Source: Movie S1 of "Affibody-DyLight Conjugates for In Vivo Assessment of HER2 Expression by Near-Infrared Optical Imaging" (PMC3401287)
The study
The authors make a small protein (an Affibody molecule) that binds the human receptor HER2, label it with a near-infrared dye, DyLight-750, and test it as an imaging probe in cultured cells and in mice carrying human breast tumours.

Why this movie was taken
It follows the probe in the whole animal from the time of injection. One anaesthetised female athymic nude mouse with a subcutaneous BT-474 tumour (human breast cancer cells, high HER2; the methods give the right forelimb as the injection site) lies on its side, head to the left and tail to the right. Ten µg of probe was given through a tail-vein catheter immediately after acquisition began. Single panel; green is presumably false colour for DyLight-750 fluorescence, on black. Pearl Impulse imager: one image per second for 1 min, then two per minute for about 2 h, so the time step changes. Frame number and clock time are printed below (10:14:48 AM to 12:14:58 PM). Many file frames are repeats. No scale bar.

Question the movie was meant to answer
Where in the body does the probe's fluorescence appear after injection, and how does its distribution change over two hours?

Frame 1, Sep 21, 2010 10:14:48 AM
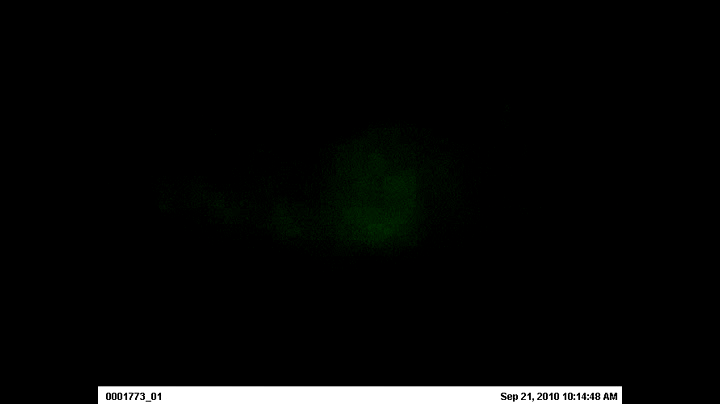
The system is a whole mouse acting as the circuit that carries, filters and captures a small protein. Probe injected into a tail vein should return through the vena cava to the right heart, cross the lungs, and be pumped by the left heart to every organ within seconds. Affibody molecules are only about 7 kDa, so in other studies they leak readily from capillaries and pass the glomerular filter, and proximal tubule cells then take much of them up. The BT-474 xenograft, reportedly at the right forelimb, competes for the same circulating pool: its cells carry abundant HER2, and probe that leaves the tumour vessels can bind there while unbound probe washes out. The movie therefore tests delivery, renal clearance and tumour retention against one another. DyLight-750 reports where dye is, not whether it is bound to HER2.

At this moment the animal is essentially at baseline. Only a very faint glow, visible after brightening, comes from the abdomen, with weaker patches toward the forelimb and head, and no bolus stands out along the tail or in the chest. This is probably tissue autofluorescence, perhaps partly from chow in the gut, though a trace of early probe cannot be excluded. Neither kidney nor tumour is distinguishable yet.

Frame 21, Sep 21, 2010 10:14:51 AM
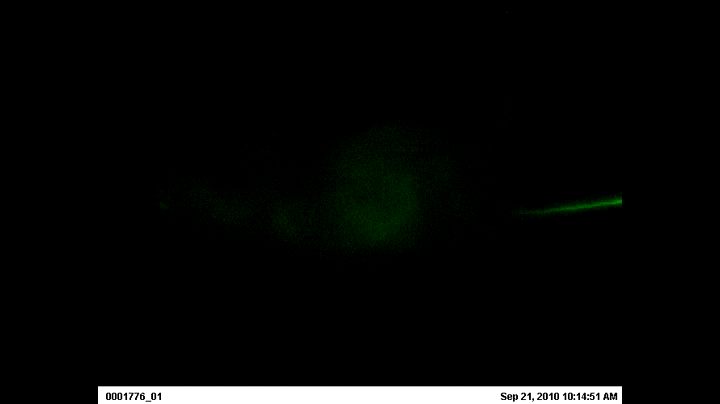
The probe has entered the animal's venous circulation and is travelling up the tail toward the trunk. The tail was dark through 10:14:50, and one second later DyLight-750 fills a narrow, straight track along it, so the bolus covered most of the visible tail within about a second. That speed and confinement fit convective flow inside a superficial tail vein, driven by the injection itself plus venous return; diffusion through tissue would be far slower. Part of the track could be catheter lying along the tail.

The signal weakens toward the tail base, marking the advancing front, probably because blood dilutes the leading edge, though a deepening vein would also dim it. From here the probe should drain through the pelvic veins into the vena cava.

The abdomen, chest and forelimb have not brightened. The abdominal glow therefore preceded the bolus, which strengthens the autofluorescence reading and makes early probe there unlikely.

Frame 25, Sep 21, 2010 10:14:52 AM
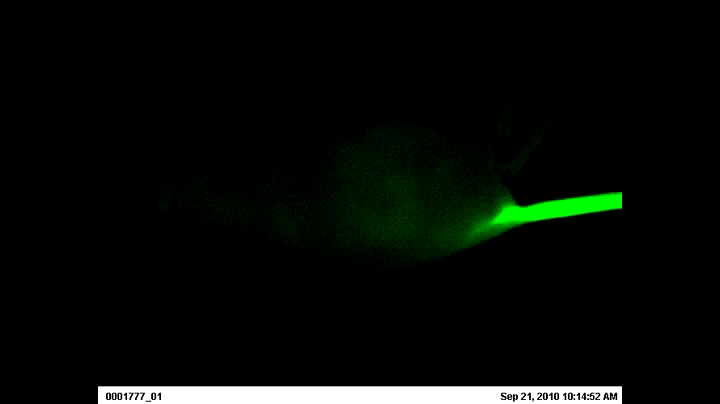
The main bolus has now come up the tail vein and is crossing the tail base into the pelvis, on its way to the vena cava. In one second the tail goes from a thin track to saturating DyLight-750 signal. A fainter streak continues into the rump along what is probably the back, since the hind limbs extend from the opposite side. The brightening tail base supports reading the earlier fade there as an advancing, dilute front. The streak dims headward, probably through dilution in pelvic blood and the deepening of the draining veins.

The tail now glows across its width. Light scatter and saturation around a full vein probably explain this, though filling of other veins or leakage cannot be excluded.

The hind limbs are also faintly outlined, probably by light spilling from the tail, because arterial delivery would first require passage through heart and lungs. The chest and forelimb show no clear rise, so systemic distribution is not yet evident.

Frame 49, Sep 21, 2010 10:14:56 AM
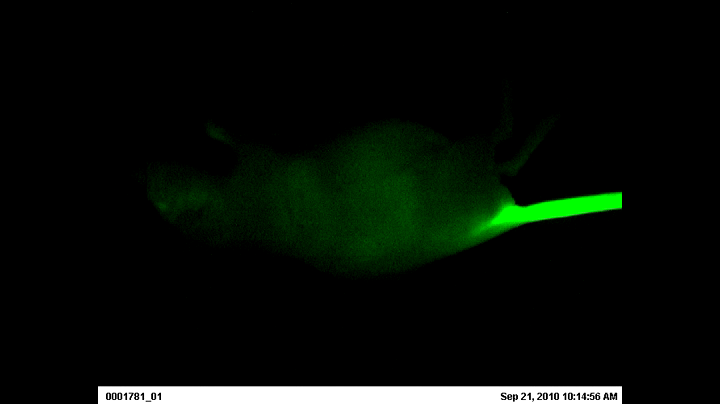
The probe has crossed the heart and lungs and is now being pumped to the whole body. DyLight-750 rises faintly in a patch of the chest by 10:14:53, then in the head, forelimb paw and abdomen at 10:14:55, and by 10:14:56 most of the body is outlined. This chest-first order fits right heart and lungs, then arterial distribution. Light from the tail cannot readily explain a bright paw so far forward, so this is the first convincing systemic delivery, about four seconds after the dye appeared in the tail.

The tail signal narrows at 10:14:53 and saturates again a second later, so the probe probably entered in two pushes. Between 10:14:55 and 10:14:56 the largest gain away from the tail is again in the chest, which may be the second push crossing the lungs.

The hind limbs also brighten, now possibly through arterial supply as well as scattered light. Neither kidneys nor tumour clearly stands out, so this glow probably reflects blood-borne probe in superficial tissue, before selective filtration or HER2 retention can show.

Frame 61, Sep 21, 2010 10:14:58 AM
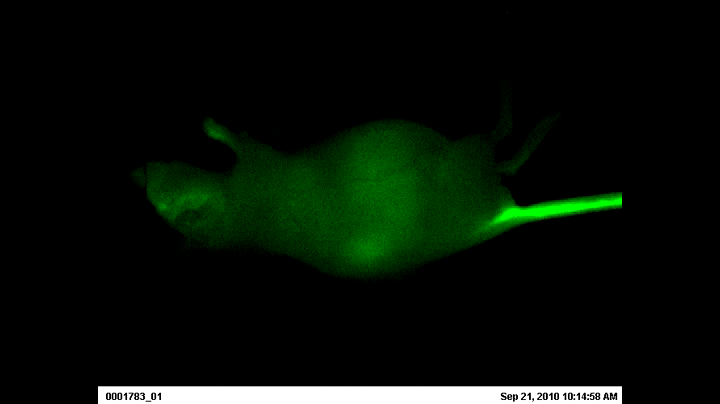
The kidney is now emerging as the first organ with a distinct signal, because arterial blood carrying probe is reaching it at high flow. A focus near the back, just behind mid-trunk, is faintly hinted at 10:14:56, clearer at 10:14:57 and distinct by 10:14:58; its position fits the kidney of the upward-facing flank. In rodents the kidneys receive a large share of cardiac output, so this early rise probably reflects mainly blood-borne probe in the cortex. A few seconds cannot separate perfusion from the start of filtration.

The veins lag behind. As the surrounding tissue lights up, a dark line runs along the flank toward the groin, about 8% dimmer than the tissue beside it, and a fainter dark curve lies behind the shoulder. They are probably superficial veins still filled with unlabelled blood, which absorbs some of the light from labelled tissue beneath.

The head, forepaw and abdomen also brighten. A bright spot behind the snout is probably the eye and its glands, and the dim oval behind it probably the thin ear.

Meanwhile the tail signal narrows and the rump streak fades, so the second push is probably draining into the central circulation. HER2 retention remains untested.

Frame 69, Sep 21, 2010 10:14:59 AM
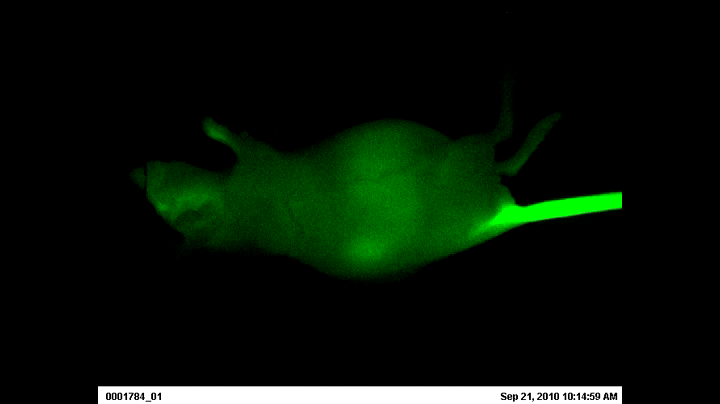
A third push of probe is probably entering the tail vein, so the animal is receiving its dose in pulses, while earlier probe keeps spreading through the arteries. Within a second the tail goes from a narrow saturated core to saturation across its width, and the streak into the rump brightens again. Recirculating arterial probe is an unlikely cause, because no artery-fed tissue is nearly this bright; a flush of dye left in the catheter or vein would look the same. This corrects the earlier reading of only two pushes.

The kidney, abdomen, chest, head and forepaw all brighten by roughly a fifth to a quarter in the same second. A rise this general fits continued arterial delivery of the second push more than uptake by any one organ. The third push is probably too recent to contribute, since the main bolus took about three seconds to travel from tail to head. The hind limb nearest the tail brightens most, but because this coincides with the tail's surge, scattered light could account for much of it.

The superficial flank and shoulder veins stay dark against the brightening tissue, so probe has reached the tissues but little has yet returned through skin veins. No tumour focus is distinguishable.

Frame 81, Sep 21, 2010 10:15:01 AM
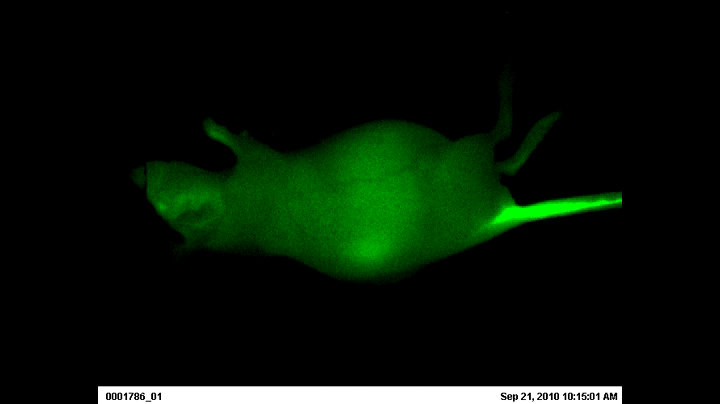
The third push is now draining out of the tail vein into the central circulation, while the kidney and trunk take up more of the circulating probe. DyLight-750 still saturates the tail across its width at 10:15:00. One second later the signal has shrunk to a core that is thinnest at the far end and broad near the tail base, as expected if the trailing end of the push is being swept trunkward. Because the wide glow collapses this fast, most of it was probably scattered light from a full vein, with leakage into tail tissue a smaller part.

The kidney focus brightens by about a fifth over two seconds even as the tail dims, so tail scatter cannot explain the gain. The viscera between kidney and belly gain about as much and the chest proportionally slightly more, so the kidney is not yet pulling ahead. The head rises by about a tenth and the forepaw slips slightly. Together this fits arterial delivery to well-perfused trunk organs, perhaps with early filtration, but tubular retention cannot be inferred. The tumour remains indistinct.

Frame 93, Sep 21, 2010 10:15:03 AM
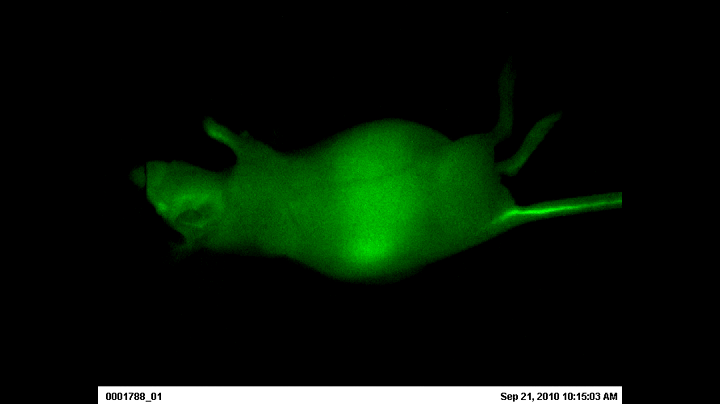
The body as a whole is now filling with probe as the third push joins the arterial circulation, with the abdominal organs gaining most. Over two seconds DyLight-750 climbs by about a quarter in a broad band across mid-trunk, from the kidney toward the belly, while the chest, head and forepaw rise by nearly a fifth. The general rise fits a fresh arterial pulse; the extra gain in the band fits the large blood flow to the kidneys and viscera. The growth is greatest between kidney focus and belly, which would suit liver filling, since most hepatic blood arrives through the portal vein after crossing gut and spleen, but liver, intestine and deeper vessels cannot be separated through the overlying tissue.

The kidney focus is brighter still and merges into the band. Filtration has probably begun, though perfusion alone could explain the rise.

The tail vein continues to clear, its saturated core shrinking to a thin line. That line is probably residual dye in the vein or catheter, and the dim surrounding tail supports scatter over substantial leakage. The flank and shoulder veins are still dark, so labelled blood has not yet filled these skin veins.

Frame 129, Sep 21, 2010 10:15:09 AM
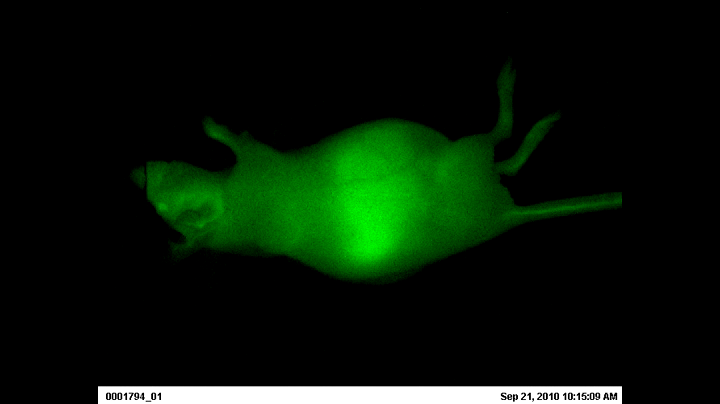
The animal is moving from first delivery to mixing, as the viscera keep loading and probe begins to return through the skin veins. Over six seconds the strongest DyLight-750 gain lies between the kidney focus and the belly, larger than at the focus itself, which nonetheless rises and nears display saturation. Liver and gut filling through the portal circulation could explain this, with filtration adding to the kidney. The head stays level and the forepaw loses nearly a fifth, probably as the concentrated first pass gives way to mixed blood.

Behind the shoulder, the dark curved line fades, disappears near 10:15:06 and is slightly brighter than its surroundings by 10:15:09. A superficial vein whose unlabelled blood is being replaced by probe-bearing blood would do this, roughly ten seconds after arterial arrival. The tissue around it brightens by about a quarter, against an eighth in the chest, but vein filling and perfusion could account for that. The flank vein is still dark.

The tail vein has nearly emptied. The farther hind foot nearly doubles its signal as the tail dims, so arterial filling, not tail scatter, now accounts for most of its glow. HER2 retention remains untested.

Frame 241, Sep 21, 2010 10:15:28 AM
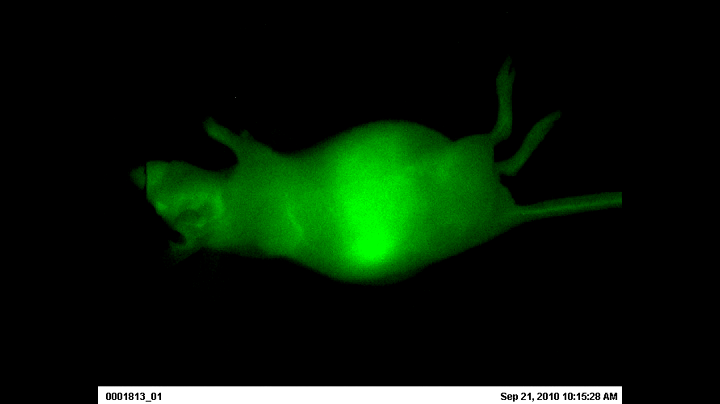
The superficial veins have now filled with returning probe, and the trunk as a whole is loading faster than the extremities. The curved line behind the shoulder goes on brightening, reaches about 12% above its surroundings by 10:15:12 and holds there. The dark flank vein fades over the same seconds and is no longer distinguishable by about 10:15:20. Both changes fit labelled blood replacing unlabelled blood in skin veins, well after the arteries delivered it; a skin fold would not reverse contrast.

The kidney's DyLight-750 focus develops a saturated core that enlarges steadily, as glomerular filtration and early tubular uptake would predict, but saturation hides the true rate. The belly and chest also gain about 15%, the head less than 10%, and the forepaw dims slightly. Probe leaking from trunk capillaries into tissue, with some light scattered from the kidney, could explain that wider rise, so renal extraction is likely but not isolated.

Tissue around the shoulder vein gains about a quarter, slightly more than the chest. This is the first hint of extra uptake where the tumour may lie, but it has no clear outline, and perfusion or leakage explains it as well as HER2 binding.

A groin patch was already present, so it gives no evidence of urine reaching the bladder.

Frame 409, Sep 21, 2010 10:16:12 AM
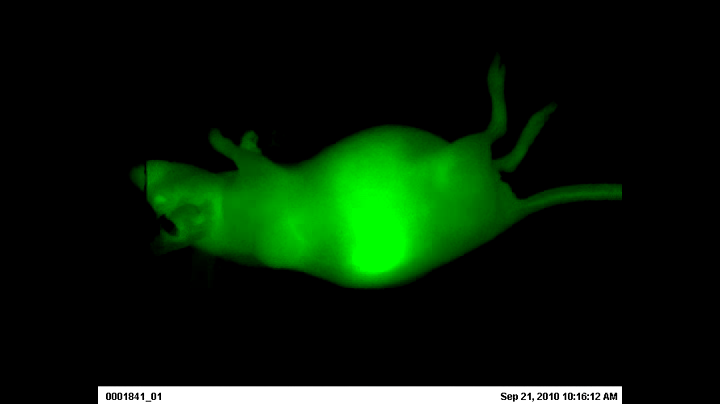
The kidney is continuing to extract probe from the blood, now most plausibly by glomerular filtration with early tubular uptake. Its saturated core grows steadily through 10:15:55 and is larger again at 10:16:12, while the head and chest change little. Some of that spread is scattered light, and liver may contribute to the band.

Behind the shoulder, a diffuse glow develops around the bright vein and becomes a rounded area about a quarter brighter, against about a tenth in the chest. Over the same time the vein loses contrast, from about 13% above its surroundings to 2%. Probe is probably passing from vessels into the tissue there, so tissue signal catches up with blood. Because this lies near the forelimb, it is the first real candidate for the tumour, with the vein running over it. Perfusion and leakage alone could produce this glow, so HER2 binding is still unproven.

The groin patch also brightens by more than a tenth; bladder, skin fold and inguinal tissue remain possible. The last image is smoother and the animal has shifted, so the sudden final step in the kidney's extent may be partly acquisition or posture.

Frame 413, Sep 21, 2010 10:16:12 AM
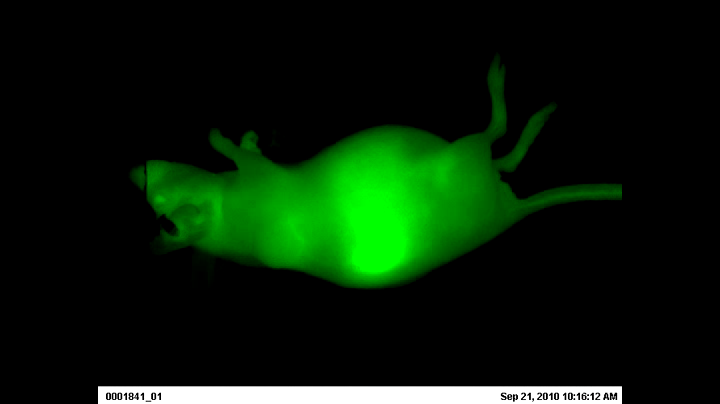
The mouse does not change here: the printed clock stands at 10:16:12 and this image is the same exposure shown again. Kidney, belly band, the rounded area behind the shoulder with its vein, and the groin patch keep the same DyLight-750 signal. No transport, filtration or tumour uptake can be read from this pair, and neither HER2 retention nor urine reaching the bladder gains any evidence.

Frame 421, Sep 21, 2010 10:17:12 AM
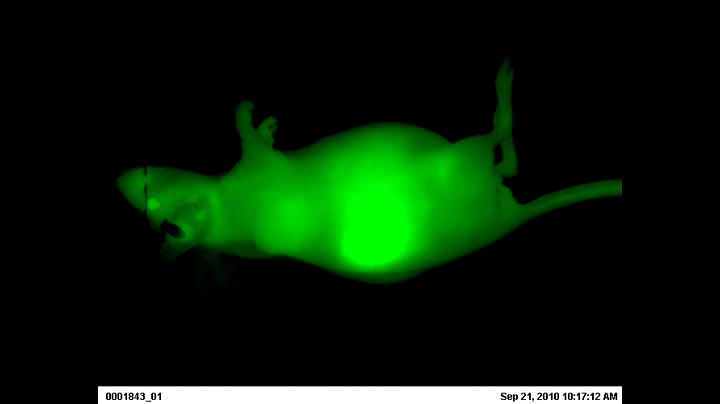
The kidney is still gathering probe, while tissues across the trunk are probably filling with probe that has left the blood. The saturated renal core widens by 10:17:12, as continued filtration and tubular uptake would predict. However, the mouse moves its limbs at 10:16:42 and then its head, and has probably rolled slightly, since the back margin dims while the belly side brightens; some of the gain may come from a kidney facing the camera more directly.

Behind the shoulder, the glow becomes broader and somewhat brighter, and the bright vein fades into it. The vein would lose contrast as plasma probe falls and probe in the surrounding tissue rises, although posture could also hide it. The area ends in a step-like edge toward the neck, as a raised tumour might, but a shoulder fold would look similar. The groin patch gains about a tenth, at least as much as this area, so the rise here is not yet selective and HER2 binding remains unproven.

The spot behind the snout, probably the eye or its glands, brightens as the head turns, so it says little about uptake.

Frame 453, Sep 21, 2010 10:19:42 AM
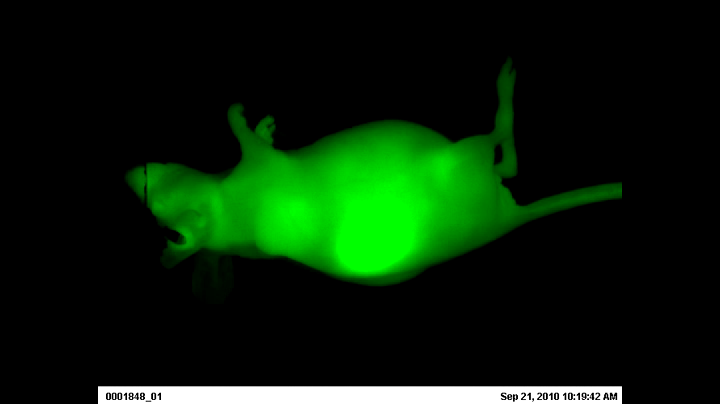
Probe is now leaving the blood for the tissues: most of the body still gains while the visceral band begins to lose. The belly band beside the kidney peaks near 10:17:42 and then falls slightly, as plasma probe passing through liver and gut would when filtration and leakage lower it. In another study, liver activity of a HER2 Affibody fell steeply between 10 and 30 minutes (PMC11377979). The kidney's saturated core widens toward the back and both ends, and this divergence from the band favours continued filtration and tubular uptake, although saturation and slight shifts in posture prevent a true rate.

The dark flank vein returns faintly from about 10:17:42, consistent with blood again carrying less probe than the tissue beneath it.

Behind the shoulder, the rounded area brightens by about a sixth, close to saturation. Neck, chest and hind foot gain nearly as much in proportion, so leakage into tissue could explain this rise without HER2. The area's curved headward edge holds its place as the head turns and the forelimb shifts, which makes a tumour more likely than a skin fold.

The groin patch also gains about a tenth; bladder and inguinal tissue remain possible. The eye spot fades as the head turns, so its loss says nothing about clearance.

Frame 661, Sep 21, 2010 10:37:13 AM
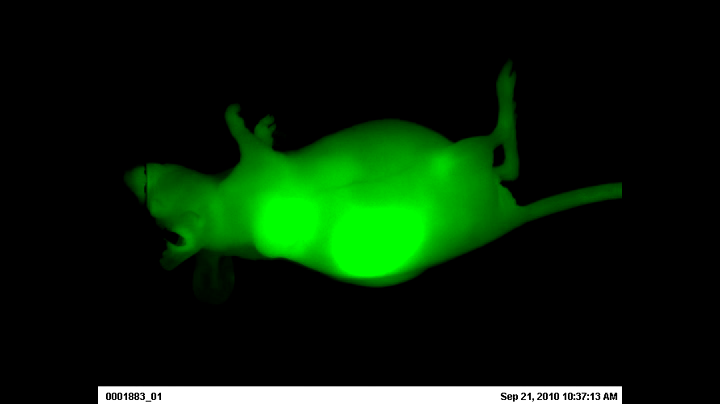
The tumour is now retaining probe while the body begins to clear it, the first pattern here that favours HER2 binding over passive leakage. The rounded area behind the shoulder brightens to display saturation, mostly by 10:28, and holds there. The visceral band falls throughout, and the head and neck turn downward near 10:25. Unbound 7 kDa protein should diffuse back out as plasma levels fall, so capture at surface HER2 is the likelier cause; internalisation of HER2-bound Affibody is slow in cultured BT-474 cells (PMC7865858). A blocking control would be needed to prove it, and saturation hides any further gain.

The kidney's core widens until about 10:25 and then draws back by roughly a tenth, while remaining saturated. Tubular cells probably hold most of the filtered probe; loss of blood-borne probe and of light from the dimming band could explain the retreat.

The flank vein darkens and sharpens, and near 10:21 a dark line crosses the tumour where the bright vein ran, before saturation hides most of it. Venous blood therefore probably now carries less probe than the tissue and absorbs its light.

A faint patch behind the forelimb, possibly liver, stands out as the belly dims. The groin patch peaks near 10:25 and falls, making bladder filling less likely than inguinal tissue.

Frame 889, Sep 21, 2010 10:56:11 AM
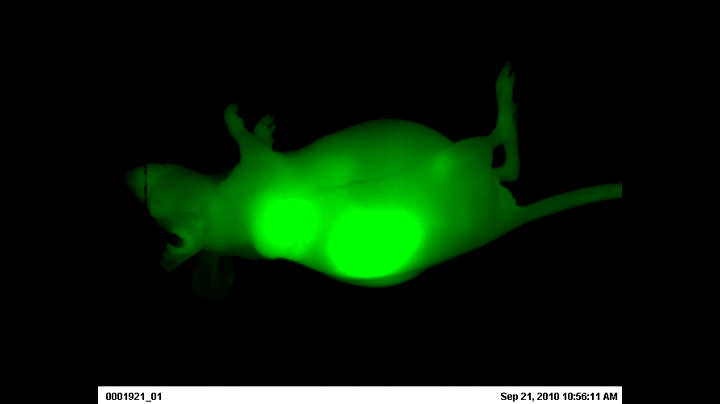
The mouse is now mainly washing out unbound probe, while the tumour and kidney hold theirs. Over 19 minutes the head, limbs, belly and rump dim slowly and without a distinct step, as expected when probe returns from tissue to blood and is filtered by the kidney. The tumour stays saturated over nearly the same area, so its contrast with neighbouring tissue improves. This retention during washout strengthens the case for HER2 capture, although saturation could hide a modest loss and slow drainage from tumour tissue could contribute.

The kidney's core also keeps nearly the same extent, with only a small shift that breathing or posture could explain. Proximal tubule cells are probably holding reabsorbed probe or its dye-bearing fragments.

The groin patch dims with the body, further weakening the bladder reading and suggesting inguinal tissue without strong retention. The patch behind the forelimb, possibly liver, persists. The dark flank line becomes sharper, consistent with a vein carrying little probe and absorbing light from tissue beneath.

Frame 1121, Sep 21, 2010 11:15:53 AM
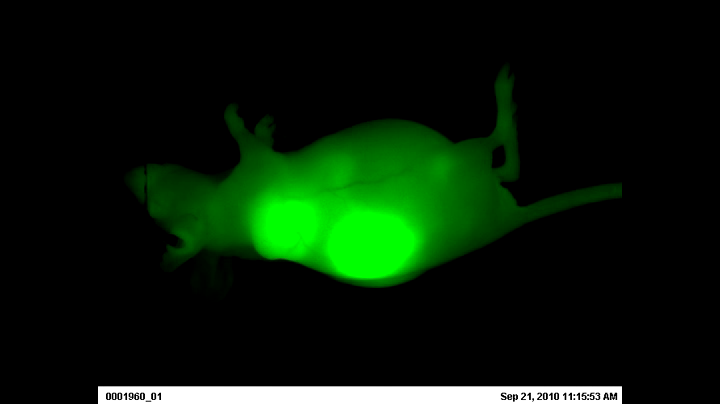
The mouse is still slowly clearing unbound probe, and both the tumour and the kidney have passed their visible peak extent. The belly, limbs and groin patch dim slightly, while the tumour remains far brighter than its surroundings an hour after injection, as HER2 capture would predict. Its saturated area retracts a little at the margins, probably as weakly held probe drains out or less light comes from surrounding tissue. Retention is therefore strong but perhaps not complete.

Dark branching lines sharpen over the tumour's rear margin, faint at first and distinct by 11:15. They are probably superficial vessels whose blood now carries little probe and absorbs light from labelled tissue beneath. The flank vein also sharpens, and a side branch toward the kidney emerges, consistent with falling plasma probe.

The kidney's core contracts slightly at its tailward end. Slow loss of probe or its fragments from the tubules could explain this, but so could lower background or a small organ shift, and saturation hides the true change.

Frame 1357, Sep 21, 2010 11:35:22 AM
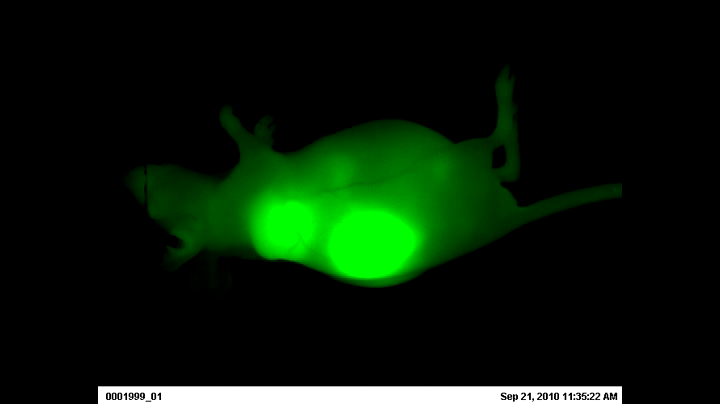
The mouse is still clearing loosely held probe, and the tumour's bright area shrinks faster than the kidney's. Over 19 minutes the head, limbs, belly and groin patch dim a little further, without a distinct step. The tumour's saturated area draws in by about a sixth, chiefly at its rear margin, where the dark vessels become clearer. Unbound probe draining from the interstitium is the likeliest loss, since HER2 Affibody binding is reported to be picomolar with slow dissociation (PMC9146794), though less scattered light from the dimming body could add to the retreat. Its core remains saturated, as expected if most of the probe there is bound to surface HER2.

The kidney's core keeps its extent within a few per cent, and its tailward end neither retreats further nor recovers. Tubule cells are probably still holding probe or its fragments, but a kidney far above saturation could lose as large a fraction as the tumour with little change in outline.

The patch behind the forelimb, possibly liver, fades less than the tissue around it, suggesting slower clearance there.

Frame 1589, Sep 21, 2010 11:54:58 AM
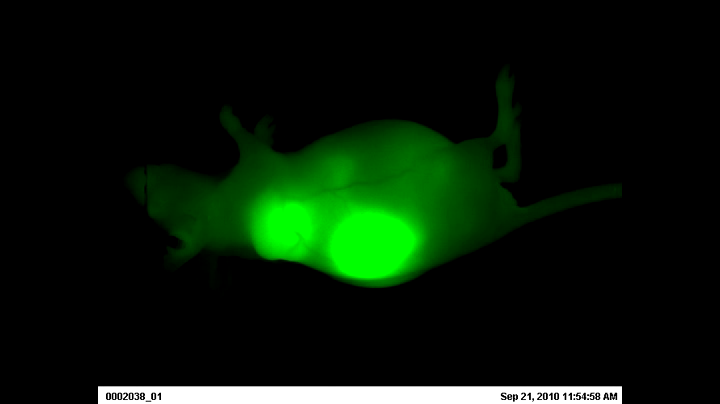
The mouse continues its slow washout, and the tumour is now visibly losing some probe while keeping most of its contrast. The tumour's saturated core shrinks by about a seventh over 19 minutes, leaving a broader unsaturated rim where the dark surface vessels show more clearly. Unbound probe is probably draining from the interstitium, with some dissociation from HER2 possible and less scattered light from the dimming body adding to the retreat. The core still far outshines the neighbouring flank, as receptor capture would predict.

The kidney's core draws in only by about 5%, which saturation makes hard to compare with the tumour.

The head and limbs dim by a further sixth or so, and the groin patch nearly blends into its surroundings, consistent with unbound probe leaving peripheral and inguinal tissue. The belly in front of the groin no longer falls. Probe or dye-bearing fragments may be held in gut or liver there, though food autofluorescence sets a small floor. The patch behind the forelimb, possibly liver, fades less than tissue beside it, so clearance there still seems slower.

